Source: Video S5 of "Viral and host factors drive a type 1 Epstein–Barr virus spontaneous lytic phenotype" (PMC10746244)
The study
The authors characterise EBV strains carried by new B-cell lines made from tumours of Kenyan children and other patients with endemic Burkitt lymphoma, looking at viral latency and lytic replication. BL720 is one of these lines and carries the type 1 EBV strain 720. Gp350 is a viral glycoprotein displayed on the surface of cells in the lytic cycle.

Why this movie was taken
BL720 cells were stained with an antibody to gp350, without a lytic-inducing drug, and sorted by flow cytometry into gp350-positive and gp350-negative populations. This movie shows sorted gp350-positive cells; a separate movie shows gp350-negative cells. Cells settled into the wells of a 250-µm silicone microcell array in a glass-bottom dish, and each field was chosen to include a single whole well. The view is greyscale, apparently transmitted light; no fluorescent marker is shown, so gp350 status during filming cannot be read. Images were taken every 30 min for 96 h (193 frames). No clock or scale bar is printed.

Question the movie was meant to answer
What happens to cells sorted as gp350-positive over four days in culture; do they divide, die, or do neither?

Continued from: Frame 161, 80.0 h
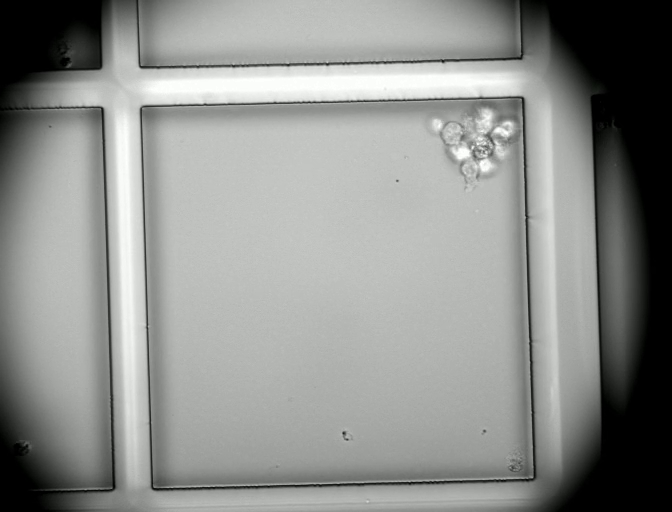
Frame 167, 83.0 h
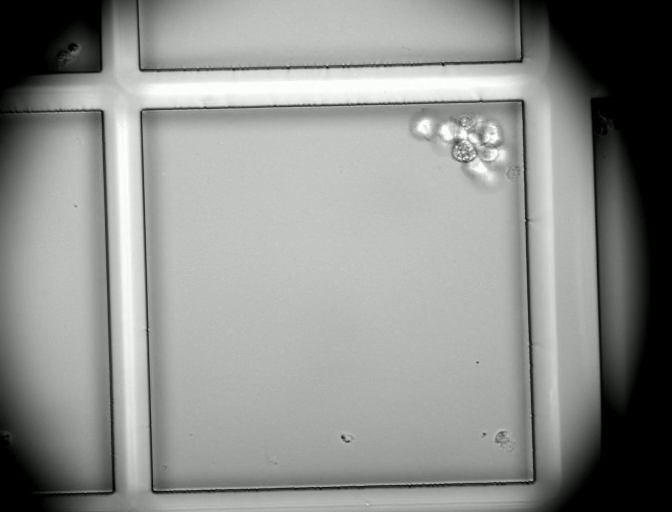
The gp350-sorted survivors' lineage keeps reorganising its loosely adherent aggregate, with several cells still actively crawling, but one member may be dying. By 80.5 h the cells pull into a compact column, then open by 81.0 h so that about eleven bodies can be resolved. A smooth, round, paler cell about 14 µm wide sits at the clump's edge then; at 81.5 h a cell at that edge is pale and granular with a faint envelope, suggesting membrane failure, although the two frames may not show the same cell. One cell carries a ragged, pointed process at 82.0 h, and by 83.0 h the group stretches along the top wall with one rounded cell about 25 µm out at its end.

The coarsely granular body, most likely the same one, shifts about 10–20 µm per frame from 81.5 h, less anchored than noted before. Pulling neighbours could carry it, so it may still be a corpse. A pale, granular body about 10 µm wide becomes distinct by the side wall from 82.5 h, probably remains shed from the clump, though its origin is untraced.

The side-wall corpse slides roughly 20 µm back inward without repolarising, while the floor-wall fragment stays put.

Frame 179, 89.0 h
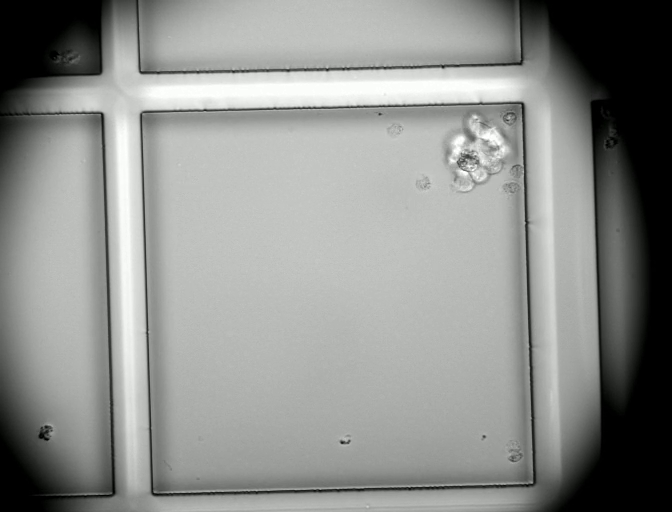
The gp350-sorted lineage is still dividing, while probable corpses also accumulate. The cell at the end of the line breaks free by 83.5 h and at 84.0 h lies about 35 µm from the clump, still bearing pointed protrusions. At 84.5 h it has been replaced, in almost the same place, by two equal, round cells about 11–12 µm wide, touching each other and well clear of the clump. This is the clearest sign of division so far: the cell must have rounded and cleaved within 30 min. Arrival of two clump members of matched size is possible but far less likely. By 85.0 h no cell stands apart and the clump has shifted toward that spot, so the daughters have probably re-adhered. At 84.0 h the clump opens into about ten bodies, many petal-shaped and tapering inward.

Pale, finely granular bodies about 10 µm wide increase outside the clump, from one at 83.0 h to three at 84.0 h and five at 89.0 h. A rounded core inside a swollen, pale envelope also stands at the clump's edge at 83.5 h. The pale bodies shift without protruding and have lost the refractile look of intact cells, consistent with shrunken corpses or large fragments. Earlier corpses could account for only some of them, so newer deaths among descendants are likely. The coarsely granular body still travels with the clump.

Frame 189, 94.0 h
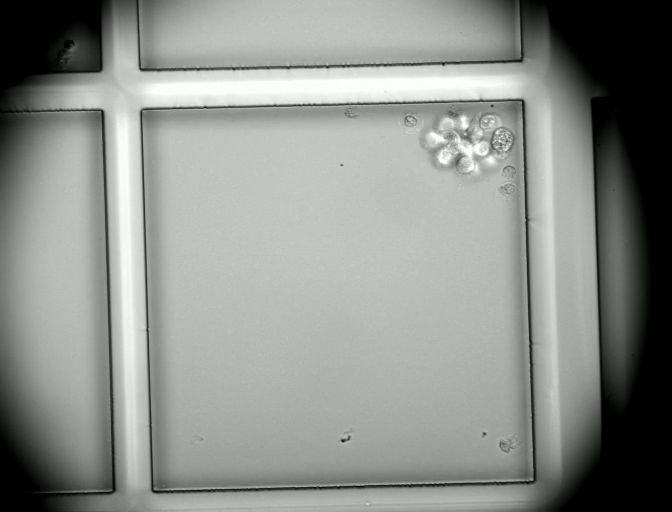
The gp350-sorted lineage keeps remodelling its aggregate while carrying a degenerating cell or corpse, and growth over these 5 h is at most modest. The clump stretches toward the corner at 90.5 h, separates into two lobes by 91.5 h, then opens at 92.5 h into about eleven or twelve bodies. This supports several earlier divisions, but no furrow is visible, and better spreading could explain the slight rise from ten. One outer cell tapers to a point away from the clump, either an actin-rich front or a uropod, and has drawn in by 93.0 h.

The coarsely granular body, if the same one, passes from the clump's interior to its floor-facing edge, and by 94.0 h lies beside the side wall, about 16 µm wide with a sharp rim. Vacuolation within an intact outline suggests degeneration; it could be lytic infection, but no marker shows this.

About five pale corpses remain outside, two apparently drifting to the top wall by 92.5 h, so no further death is clear.

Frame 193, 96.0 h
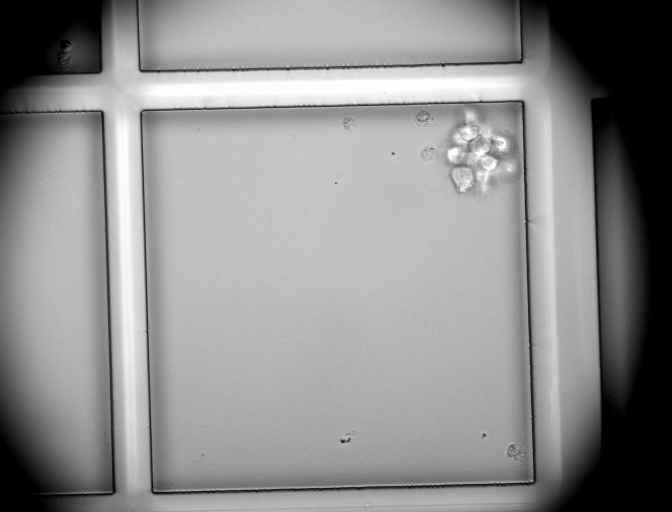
At four days the gp350-sorted lineage is still alive and motile, so its cells share no single fate. The aggregate narrows diagonally at 94.5 h, opens at 95.0 h into about eleven or twelve bodies, one bearing short, pointed protrusions, then repacks with about ten resolvable by 96.0 h. That fall probably reflects stacking. With two or three living founders, this supports roughly two rounds of division or slightly more.

The coarsely granular body crosses about 20 µm to the clump's opposite face by 95.0 h, probably dragged by crawling neighbours. The large ragged cell facing the well at 96.0 h could be that body or a spread living cell.

A dense core in a pale envelope persists outside, possibly the ballooned corpse. The pale bodies at the side wall are no longer distinct, probably covered or picked up.

Three of six starting cells apparently died early, a fourth may have degenerated against the wall, and the others proliferated. Positive gp350 staining therefore need not mean terminal lytic infection. Because gp350 is made only late, after viral DNA replication (PMC7699388), bound virions, imperfect sorting or survival after late gene expression explain this better than an early abortive infection.

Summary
BL720 tumour cells sorted for surface gp350 took divergent paths. Six cells were present at 0 h. A side-wall cell blebbed violently at 5.0 h and carried a swollen membrane blister by about 9–10 h. Two others crawled across the well, probably by actin protrusion and myosin contraction; one condensed to a compact body by 15.0 h, and the other rounded and ballooned around a dense core by 22.5 h, a necrosis-like death.

In the remaining cluster two cells stayed active, while a small body fixed to the wall was perhaps the third founder. The pair became three cells at 40.5–41.5 h, about four by 46–50 h and about six intact-looking cells by 57.5–58.5 h, when the clump left its wall carrying one coarsely granular, blistered body. It then apparently collected the upper-corner corpses and crossed the well. About ten bodies were visible by 76.5 h and ten to twelve by 92.5–96 h; the clump's footprint rose from about 1,500 µm² at 58 h to about 2,400 µm² at 90–95 h, including carried corpses. Its cells still changed shape and neighbours, implying intact cytoskeletal control and weak adhesion. Pale corpse-like bodies outside it increased between 83 and 89 h, suggesting later deaths.

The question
Some gp350-sorted cells die and others divide, so they share no single fate. Three of six starting cells died by about 9–24 h, and a fourth may have degenerated. Two or three founders gave rise to most of the ten to twelve later bodies. The clearest division is at 84.0–84.5 h, when one cell standing alone was replaced by two equal, touching round cells; 40.5–41.5 h is a probable earlier one. In two companion gp350-positive movies, single cells also rounded and split into two, at 22.0–22.5 h and 31.0–31.5 h. Most other divisions here are inferred from counts that stacking and corpses blur. Which founders divided is unknown, and none can be shown to have stayed alive undivided. In the companion gp350-negative movie, cells also crawled and clustered, and by 96 h most looked shrunken or ballooned, so death is not peculiar to gp350-positive cells. Unread gp350 status and few wells prevent linking either fate to lytic infection.

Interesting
1. A lineage sorted as gp350-positive divided, beginning probably at about 41 h. gp350 is a true late product that needs viral DNA replication (PMC7699388), so early abortive infection would not explain it; bound virions, imperfect sorting or survival of a late lytic state could. Confidence is high for division, low for its cause. Film with a late-lytic reporter and FUCCI cell-cycle sensors, and strip bound virions before sorting.

2. Deaths looked different: one cell blebbed and then blistered, one shrank, and one ballooned without blebbing. This could reflect apoptosis with secondary necrosis versus direct lysis, perhaps at different lytic stages. Confidence is moderate for the shapes, low for mechanism. Combine a lytic reporter with caspase-3/7 and membrane-permeability dyes, then add caspase or viral DNA polymerase inhibitors.

3. The living clump travelled hundreds of micrometres, apparently carrying corpses, one of them recognisable in most frames from 57.5 h. Adhesion could aid survival, and contact might pass virus to neighbours, though no transfer was seen. Confidence is high for collective movement, moderate for towing, very low for transfer. Block LFA-1/ICAM-1 adhesion or actin assembly, and track labelled corpses and tagged virions.

